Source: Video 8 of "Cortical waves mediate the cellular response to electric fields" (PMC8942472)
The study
The authors fuse Dictyostelium discoideum cells with electric pulses into giant cells up to ten times wider than a single cell, place them on flat or nanoridged surfaces, apply constant electric fields, and film actin activity at the cell cortex.

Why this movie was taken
It is one of several made at different field strengths; this one is at 15 V/cm, on a ridged surface. The cells express LimE-RFP, a reporter of filamentous actin (shown in white). The electrotaxis experiments used aca-null cells, which make no cAMP and so do not relay chemotactic signals, starved for 2 h. Single panel, spinning-disk confocal, focused on the basal surface. The field is on from 0 min, with the cathode (-) at the left and the anode (+) at the right, as the label shows. One image every 10 s; the printed clock (min:s) runs from 00:10 to 27:40. Scale bar 10 µm. Smaller, single cells may also be in view.

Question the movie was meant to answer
Does a 15 V/cm field affect the actin activity or movement of giant cells on ridges, and if so, how and when?

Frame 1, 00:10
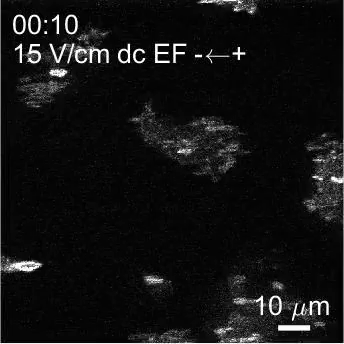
These giant Dictyostelium cells, each made by fusing many amoebae, carry a cortex large enough for several actin waves to run at once. In this excitable system, Ras/PI3K signalling and Arp2/3-driven branching fire actin assembly locally, and slower inhibition then shuts it off. On flat surfaces the waves spread across the basal membrane and push out protrusions where they reach the edge; nanoridges are known to nucleate actin and guide it into streaks along their length. LimE-RFP binds filamentous actin, so bright signal marks active polymerisation. The experiment asks whether a steady field, acting on cells that cannot relay cAMP, can bias this activity and steer the cell.

Ten seconds into the field, actin activity is patchy and shows no clear bias toward either electrode. The central cell, about 35 µm across and probably a fusion product, carries short streaks scattered over its basal surface, the brightest in its interior rather than at an electrode-facing edge. The streaks lie mostly parallel to the field axis, so the ridges probably run that way too, and guidance by ridges and by the field will be hard to separate along that line. Small, bright neighbours are probably single cells. One frame cannot show movement, so this serves as a near-baseline.

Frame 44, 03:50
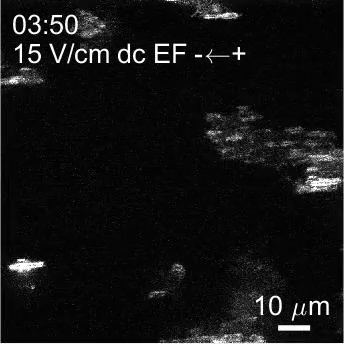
The giant cell has moved toward the anode, pulling its cathode-side end forward by a little over 20 µm, while its neighbours show no shared direction, so this movement isn't yet evidence of field steering. By 00:50 long, parallel F-actin streaks filled its anode-facing half and the dim opposite end was retracting, as expected when one active region becomes the front. Their alignment strengthens the case that the ridges run along the field axis.

The polarity then became less clear. By 02:00 activity occupied both ends around a dimmer middle, and with bright streaks at the cathode-facing edge that edge stopped retracting from about 02:10 to 02:40, probably because a second front was competing with the first. Retraction then resumed at about 7 µm/min while those streaks were still bright, so firing at this end can delay the rear but did not hold it. The anode-side front meanwhile stretched along the ridges to meet the neighbour by about 02:40; their boundary is now unclear. That neighbour fired strong streaks at its cathode-facing edge, with little advance. Contact could have contributed, as could spontaneous excitability.

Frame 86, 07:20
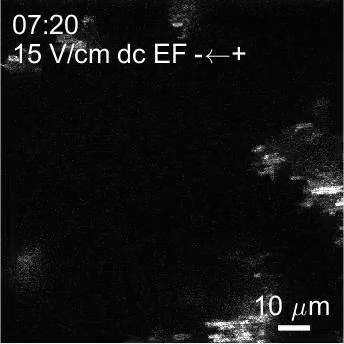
The giant cell is still moving toward the anode, and its cathode-facing end retracts fastest when its own F-actin is low. That end advanced about 14 µm overall. It moved fastest between about 04:20 and 05:30, when its streaks faded to a nearly smooth, dim cortex by 05:00. A new F-actin patch then ignited there and brightened through 06:10, and the edge almost stalled from about 05:50 to 07:00. It then drew back roughly 3 µm by 07:20 with the patch still lit. This fits the idea that a second active zone slows retraction without blocking it, probably by protruding against the main front, though that front now lies out of view.

The touching neighbour fired, dimmed and refired along its cathode-facing edge without advancing toward the cathode; instead it spread several micrometres sideways, across the ridges. Elsewhere one cell drifted cathode-ward, while a small cell lost its bright streaks in place. *Dictyostelium* usually migrates to the cathode, so after seven minutes this field is not visibly imposing that direction, while activity remains ridge-aligned.

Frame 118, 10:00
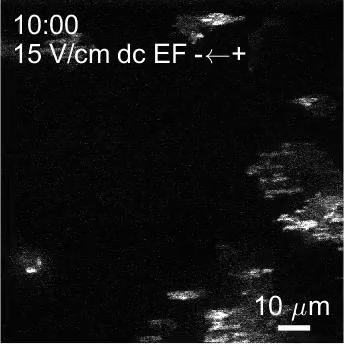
The giant cell has reversed along the ridge axis. Its cathode-facing cortex first let its F-actin patch die down to a small spot by 08:10, and the smooth, dim edge drew back about 5 µm by 08:40. Faint streaks then reignited there and spread from 09:00, and the edge pushed roughly 7 µm toward the cathode by 10:00. The quiet gap fits excitable actin passing through inhibition before firing again, but this time refiring drove protrusion rather than merely stalling retraction.

The touching neighbour, which had fired without advancing, now extended about 10 µm cathode-ward while also spreading across the ridges, its streaks multiplying at that edge. A small cell nearby also lit up and stretched cathode-ward.

This is the first hint of a cathodal bias, perhaps because the field slowly lowers the firing threshold there. But another small cell extended its bright front over 10 µm toward the anode, so spontaneous repolarisation along the ridges remains possible.

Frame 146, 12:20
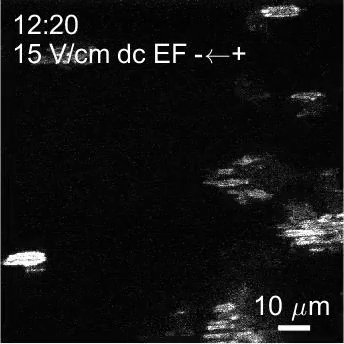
The giant cell now sustains its reversal, with F-actin firing repeatedly at its cathode-facing front instead of flaring and dying out. This edge advanced about 14 µm and sped up, covering roughly 5 µm by 11:10 and 8 µm more by 12:20. New streaks kept appearing near the advancing margin while the visible cortex behind stayed dim, a front-back polarity opposite to the early one. Ongoing excitation at the front, with inhibition behind it, would produce this pattern.

The touching neighbour keeps firing too, but its streaks only reshuffle: its edge reached toward the giant cell around 11:10, then fell back with no net gain. A thin band of streaks still joined the two cells at 12:00, but by 12:20 a gap had opened between their active edges, so the giant cell is pulling away. Firing alone is therefore not enough for migration of the neighbour; its adhesion or a competing front may hold it.

A small cell near the cathode lit up and stretched cathode-ward, strengthening the hint of bias. Yet the small cell heading for the anode went about 17 µm further, so the field's control is partial at best.

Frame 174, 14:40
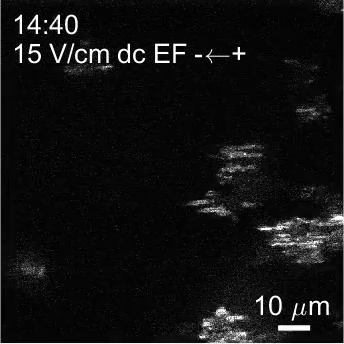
The giant cell still fires at its cathode-facing side, but its single front has split in two and its advance has slowed. Its leading tip gained only 5-6 µm toward the cathode, against 14 µm in the last interval. Firing strengthened in the flank nearest the neighbour from 13:10, and by 14:40 two streak clusters about 17 µm apart across the ridges flanked a dim cortex. This middle region had fired until about 13:40, so it is probably refractory, with the wave surviving at its sides and the two fronts dividing the cell's protrusive effort. Meanwhile the anode-facing margin drew in by about 7 µm, leaving only a faint tail behind the main body, so rear retraction kept pace although the front was divided.

The anode-side neighbour's dense streaks opened into a bright rim around a dimmer interior by 14:10, consistent with a wave travelling outward. A narrow streaked protrusion then reached about 6 µm cathode-ward.

The small cells weaken the case for field control. The one near the cathode lost its F-actin and stalled, with any front beyond the edge unseen, while the anode-bound cell kept going until it was leaving view.

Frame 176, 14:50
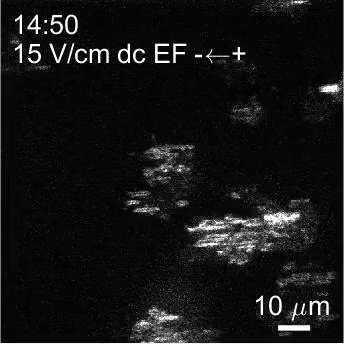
The cells did not migrate in these ten seconds. Every cell, including the dim small ones, is displaced by the same 20 µm or so toward the cathode, so the field of view was moved. Relative to one another they have barely shifted, and the giant cell keeps its two streak clusters flanking a dimmer cortex.

The new view exposes the anode-facing end of the touching neighbour, which spans about 40 µm and is probably also a fusion product. Its F-actin streaks are concentrated toward the cathode, with one very bright patch farther back, while its anode-facing cortex is mostly dim. That looks like a front-back polarity aligned with the field, and it weakens my suggestion that an opposing front beyond the frame was holding this cell back, at least at this moment.

Newly visible cells are less uniform: one small cell carries an intense F-actin patch, and another shows ridge-aligned streaks along its length. Their directions cannot yet be judged.

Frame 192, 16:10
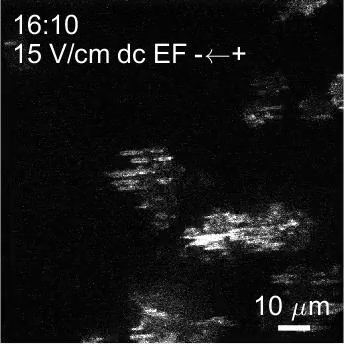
The giant cell has regained a single cathode-facing front and is moving again. Of its two F-actin clusters, the one nearer the touching neighbour lost its outermost streaks by 15:30, while firing spread into the dimmer gap. By 16:10 the streaks formed one active zone, and the tip had gained about 6 µm. Refiring of the gap fits recovery from a refractory state. The cell's anode-facing margin followed, and a dim patch between it and the neighbour drew about 10 µm toward it, probably its trailing end retracting.

The neighbour's F-actin concentrated further, its cathode-facing corner becoming very bright as the patch farther back broke up. Yet its edge gained only about 1 µm, so even front-biased actin isn't enough to move this cell; strong adhesion may be limiting.

Meanwhile, several cells beyond the giant cell shifted roughly 4–7 µm toward the anode, one developing brighter streaks. These opposite movements argue against uniform steering at this field strength, while ridge guidance persists.

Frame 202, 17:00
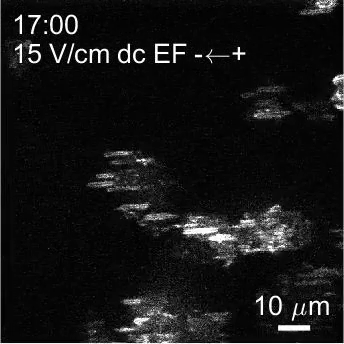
The giant cell has widened its cathode-facing front and sped up, its tip gaining about 6 µm in 50 s, most of it after 16:30. By then F-actin had drawn into streaks near the leading edge while the cortex behind dimmed. From 16:40 firing also strengthened in the flank nearest the neighbour. By 17:00 streaks lined the whole advancing side, so more of the cortex was probably pushing the same way. This supports a sustained front with inhibition behind it.

The neighbour's dense F-actin sheet broke into separate bright patches with dimmer gaps, as if parts of its cortex were turning refractory. Its thin cathode-facing tip gained about 2 µm, nearly closing the gap to the giant cell, so contact may be re-forming.

A third large cell, partly out of view, fired new streaks and extended roughly 4 µm cathode-ward, while another's trailing edge retracted about 6 µm toward the anode. The bias is growing in the giant cell but isn't shared by every cell.

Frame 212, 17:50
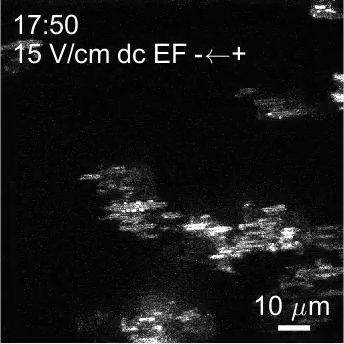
The giant cell is shifting its front sideways as it advances. F-actin in the flank farthest from the neighbour faded by about 17:30 and that margin drew in roughly 4 µm across the ridges, while the near flank filled with dense streaks and pushed about 5 µm cathode-ward. The tip gained only 2–3 µm. The earlier widening of the front was therefore brief, probably because excitation travelled along the leading side and left inhibited cortex behind it.

The near flank met the neighbour's bright corner around 17:20, though focused firing there won no ground: by 17:50 the corner had dimmed and withdrawn 2–3 µm. The neighbour's F-actin reappeared farther back, near its trailing side, so its polarity has weakened.

Surrounding responses remain mixed. A cell entering behind the neighbour extended streaks about 7 µm cathode-ward, whereas the third large cell lost its leading streak and stalled. Cathode-ward moves are becoming more common, but neighbours still respond unevenly.

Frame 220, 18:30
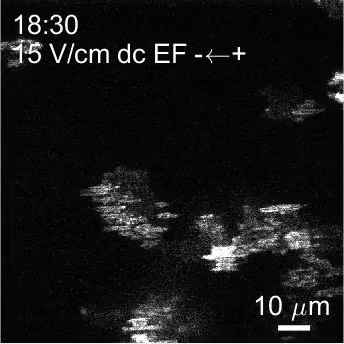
The giant cell is rebuilding its cathode-facing front by turnover rather than gaining ground. The streak at its old tip died out by 18:10 and a fresh cluster fired just beside it, leaving the tip within about 1 µm of where it was. The dense flank streaks meanwhile broke up into a band of F-actin along the whole cathode-facing side. That flank advanced about 4 µm and spread roughly 3 µm across the ridges, while the cortex behind stayed dimmer. The narrowing of the front was thus temporary, and polarity is outlasting individual streaks.

In the neighbour, the corner facing the giant cell dimmed and withdrew about 4 µm, reopening the gap. Its other cathode-facing corner flared from 18:00, but gained only about 2 µm, while one long streak on its far side extended toward the anode. The cell that came up behind it has now closed on its anode side, so some of the streaks there probably belong to that follower. Competing active zones may again be limiting the neighbour's migration.

A small cell retracted its cathode-facing end by about 8 µm and kept firing toward the anode, so steering remains uneven.

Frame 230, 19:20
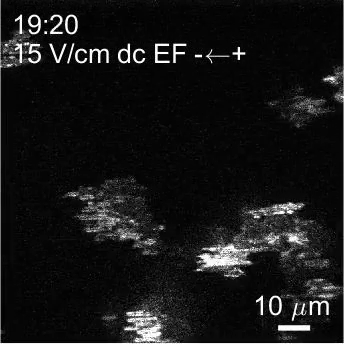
The giant cell now moves as a whole toward the cathode, with protrusion at the front and retraction at the rear together. Its tip and near flank each gained about 5 µm, while the rear lost its last streaks by 19:00 and drew in as a smooth, dim margin. The F-actin band at the front kept breaking up and re-forming as it advanced. With no rival active zone at the rear, contraction there can probably follow the front, unlike in the early stalls.

The neighbour's activity has collapsed onto one of its two cathode-facing corners. The corner facing the giant cell faded almost completely, while the other grew into a larger, intense patch of streaks. That corner gained only about 2 µm, and streaks persist on the anode side, so competing fronts or adhesion may still hold the cell.

The third large cell condensed its F-actin into a compact set of ridge-aligned streaks while its cathode-facing end withdrew about 6 µm. Field bias still isn't uniform.

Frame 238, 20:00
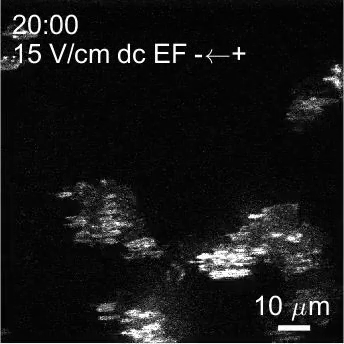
The giant cell keeps drifting toward the cathode, but its F-actin front is fragmenting. The tip and near flank gained only about 2–3 µm, while the smooth, dim rear drew in about 3 µm. From 19:50 streaks clustered behind the leading edge, leaving a dim notch beside the tip, and firing revived at the corner nearest the neighbour. Part of the edge is probably refractory, while slower rear retraction still carries polarity through.

The neighbour is becoming more polarised. Streaks along its far side died down by 19:40 to one at the cathode-facing end, and its anode-side margins withdrew roughly 2 µm. Its bright corner spread across the ridges into several intense streaks and gained about 2 µm, so weakening competition may be starting to let it move.

The third large cell refired at its cathode-facing end, regaining about 2 µm, so its withdrawal was temporary. The small cell near the anode instead retracted its cathode-facing end by about 6 µm: steering is still not uniform.

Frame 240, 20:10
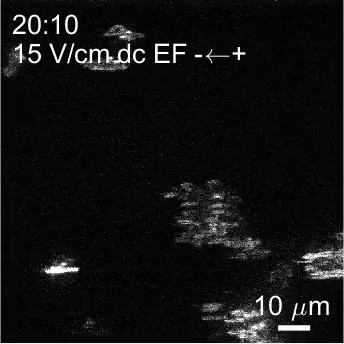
The cells did not migrate in these ten seconds. All of them, including the small ones, are displaced by the same 33 µm or so toward the anode, so the field of view was moved again; relative to one another they have shifted by no more than about 1 µm.

Actin did turn over, even in so short a time. The neighbour's bright corner, a nearly solid patch of streaks at 20:00, now has two intense ridge-aligned bands flanking a dimmer core. The core is probably entering inhibition while the sides keep firing, much like the splitting seen earlier in both large cells. In the giant cell, the corner nearest the neighbour dimmed, while F-actin filled in the gap between it and the flank, so that revival was brief.

Most of the neighbour is now out of view, so its competing fronts can't be followed. On the cathode side, a newly visible small cell carries one intense streak along the ridges; its direction cannot yet be judged.

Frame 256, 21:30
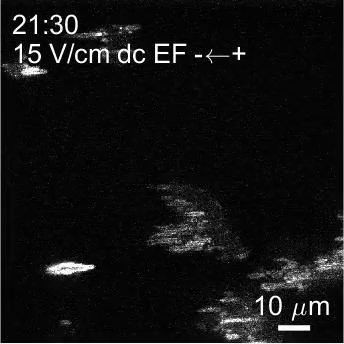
The giant cell now moves cathode-ward front and rear together, while its touching neighbour finally gains ground. In the giant cell, the near flank advanced about 8 µm and the tip about 5 µm, while the rear drew in roughly 7 µm and became smooth and dim. Long ridge-aligned streaks at the two sides left a notch between them by 21:30, so the front is split again, yet with no rival rear activity the cell keeps going.

The neighbour's intense corner dimmed as F-actin switched on in the faint cortex ahead of it, brightening from 20:30 and forming a joined front by 20:50. That faint patch was probably the neighbour's own quiet cortex; its leading edge then reached about 6 µm beyond it. Excitation spreading into recovered cortex may achieve what stationary firing could not.

Smaller cells still disagree: one extended about 10 µm cathode-ward and a dim one shifted about 8 µm the same way, but two others lengthened 5–7 µm toward the anode.

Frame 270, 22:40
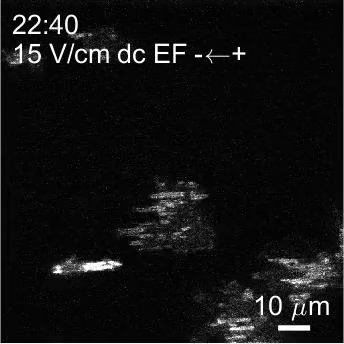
The giant cell makes its clearest whole-cell move toward the cathode yet, because F-actin refires in the notch between its two fronts. Streaks filled that gap from about 22:10 and the edge there pushed forward by more than 10 µm, as expected if refractory cortex had recovered. The near flank gained about 9 µm, while the rear corner nearest the neighbour stayed smooth and drew in roughly 10 µm. The old tip instead fell back about 2 µm as its flank's streaks spread rearward, so the lead has passed to the near flank.

The neighbour's gain was brief. Its thin leading streak reached about 3 µm further by 22:00, then faded and withdrew, leaving no net advance; recruiting recovered cortex hasn't yet made its front persistent.

The small cell on the cathode side, whose direction was unclear, is heading anode-ward. Its F-actin concentrated in its anode half, which extended about 8 µm while its cathode end dimmed and lagged. Persistent cathodal movement is still clearest in the giant cell alone.

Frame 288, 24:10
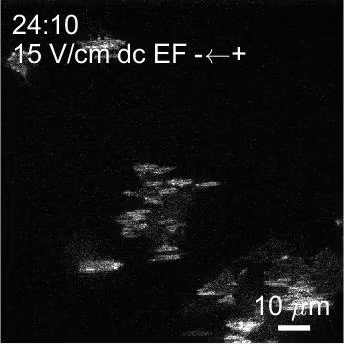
The giant cell keeps its cathode-facing polarity, but its leading edge no longer gains ground everywhere. F-actin burst out across its width while the rear kept drawing in, by about 8 µm. The near-flank tip withdrew 3–4 µm by 23:20 and regained it only by 24:10, whereas the far flank took over, pushing one long streak roughly 9 µm cathode-ward by 23:50 before that streak broke up. New streaks at both outer corners spread the cell from about 23 to 30 µm across the ridges. Waves reaching several edges at once would spread the cell this way. A lone streak on the anode side extended about 4 µm from 23:20, so rear suppression is incomplete.

The anode-bound small cell reached 4–5 µm further by 23:40, then lost its intense F-actin and withdrew to its starting point, its cathode end having retracted about 8 µm. The neighbour's cortex dimmed as it spread across the ridges, without advancing. Steering remains clearest in the giant cell.

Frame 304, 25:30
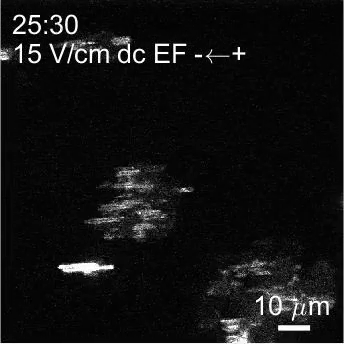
The giant cell abandons its sideways spread and resumes cathode-ward movement. Its outer corner nearest the neighbour lost its F-actin by 24:30 and drew in, narrowing the cell by about 6 µm. By then much of the middle cortex had also dimmed, but the near-flank cluster persisted. Firing refilled the gap by 25:30, fitting recovery from inhibition, and the leading tip gained about 10 µm. The lone anode-side streak shrank and withdrew about 8 µm, so rear activity did not become a competing front.

The formerly anode-bound small cell reversed. F-actin brightened within it from 24:20, then filled it as its cathode end extended about 6 µm and its anode end retracted roughly 3 µm. Another small cell also moved cathode-ward, out of view.

The large neighbour, nearly stationary for so long, now moves too. Its streaked front gained about 9 µm cathode-ward by 25:20 while its bright zone drew away from its anode side by a similar distance. It closed on a dim cell ahead, whose own streaks flared around 24:40 and then faded. The neighbour's F-actin is weaker than when it fired in place, so its movement probably depends more on a clearing rear than on stronger firing. Cathodal bias now reaches beyond the giant cell, although not every active zone produces lasting migration.

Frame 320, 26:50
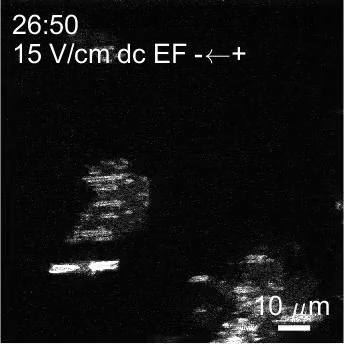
The giant cell keeps its cathode-ward polarity while excitation clears from its rear and its front divides again. The lone anode-side streak died by 25:50, and another rear cluster faded more slowly; from 26:10 the back was largely smooth and dim, and it drew in about 8 µm overall. The old tip stalled and fell back 2–3 µm, then streaks at the near corner drove a renewed push after 26:30, leaving that corner about 12 µm farther cathode-ward. The far flank also advanced, while the middle edge lagged, probably because its cortex was refractory. So polarity again outlasts individual streaks.

The small cell that had reversed is now less committed: its end nearer the cathode gained about 3 µm, but its other end also lengthened by 1–2 µm, and by 26:50 its F-actin had split into two around a dim middle, consistent with competing ends.

The neighbour's cathode-ward movement continues at both ends. Its front met the dim cell ahead around 25:40, and the dim cortex on its anode side, which may include the cell that had come up behind it, drew in by roughly 6 µm. A bright streak then pushed about 5 µm further cathode-ward from the joined cortex; whether it belongs to the neighbour or to the dim cell cannot be told. This is the neighbour's most persistent migration so far.

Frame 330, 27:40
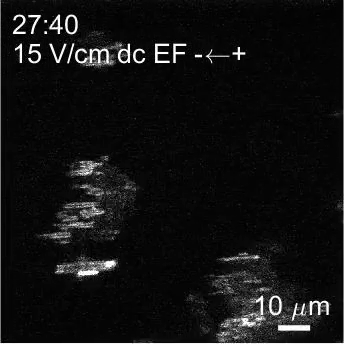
The giant cell ends the movie still heading toward the cathode, with the lagging middle of its front now refiring. Streaks filled much of the stretch between middle and near corner from 27:20 and pushed it forward by 8–10 µm, fitting recovery from inhibition. The near tip gained about 9 µm and the far flank about 4, while the mostly smooth rear drew in about 4. A cluster left behind the tip faded by 27:40, so excitation again dies behind the front.

The outlying streak ahead of the neighbour went dark by 27:10, but the neighbour's own F-actin streaks reached about 5–7 µm cathode-ward and its anode side dimmed and drew in further, so its movement persists with a coherent polarity. The small cell's cathode end dimmed and withdrew about 2 µm while actin fired along its side.

Overall, the giant cell's sustained cathode-ward migration emerged after roughly ten minutes and reinforced its polarity gradually, and the large neighbour joined it only after about 24 minutes. Inconsistent small cells, and no field-free control here, leave the field a probable, partial bias on ridge-guided excitability.

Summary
In these giant cells, Ras/PI3K signalling and Arp2/3 are thought to ignite local actin assembly, which slower inhibition then ends. LimE-RFP shows this as short-lived F-actin streaks, aligned with the ridges and roughly parallel to the field. At 00:10 activity was patchy. By 03:50 the giant cell had moved anode-ward, and until about 08:40 its cathode-facing end retracted fastest when quiet and tended to stall when streaks fired (02:10–02:40, 05:50–07:00), though it sometimes retracted with streaks still lit. From 09:00 that end refired and protruded, and by 12:20 it was a sustained front. The front split (14:40), merged (16:10) and split again (21:30), while its dim middle later refired and advanced. From about 19:00 the rear was largely quiet and retracted with the advancing front. Between 21:30 and 27:40 the leading edge gained about 34 µm, roughly 5–6 µm/min, faster than at 14:50–18:30 (about 3–4 µm/min), allowing for the shifts of view at 14:50 and 20:10. The large neighbour fired more strongly but stayed nearly in place until about 24:10, then moved cathode-ward at both ends by 10 µm or more. Small cells moved inconsistently.

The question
Probably yes, with a delay. The giant cell moved anode-ward first (00:10–08:40), reversed at 09:00–10:00, and then kept an active cathode-facing front (12:20, 18:30, 27:40) while migrating that way, most clearly after 20:10; the large neighbour followed after about 24:10. Yet small cells moved anode-ward at 10:00–14:40 and 21:30–23:40. Single *Dictyostelium* cells at 10–15 V/cm respond sooner, reaching full cathodal directedness within 10 min (PMC6679393). There is no period without the field and no field reversal here, so spontaneous repolarisation along the ridges remains possible. The study's companion movies on ridges make it less likely: the central giant cell at 10 V/cm stayed within a few micrometres for 50 min, whereas one at 20 V/cm moved cathode-ward only after more than 10 min of field and turned back after the field was reversed. With one movie per strength, this suggests rather than proves a threshold between 10 and 15 V/cm. Ridges constrain the streaks' axis but do not by themselves explain the choice of cathode over anode.

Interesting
1. Polarity outlasts the streaks. The front repeatedly split and refilled (14:40–16:10, 21:30–22:40, 26:50–27:40) without losing direction. A slower front-back state may set where cortex can refire. The observation is firm, the mechanism a guess. Test: image PIP3, PTEN and myosin II with LimE, and switch the field off mid-migration.

2. Strong firing need not move a cell. The neighbour carried intense cathode-facing streaks (16:10, 18:30) with little net gain, yet moved after 24:10 when its F-actin was only about half as bright. Competing fronts, adhesion or poor rear contraction could have held it. I am confident of the mismatch, not its cause. Test: map traction and myosin II, and compare isolated cells with less adhesive surfaces.

3. The reversal followed a quiet gap. The cathode-facing end went dim at 08:40, then refired from 09:00 as a lasting front. Earlier firing there at most stalled retraction, so existing polarity may have to weaken first. Confidence is low: one cell. Test: optogenetically silence an old front at different times after field onset.

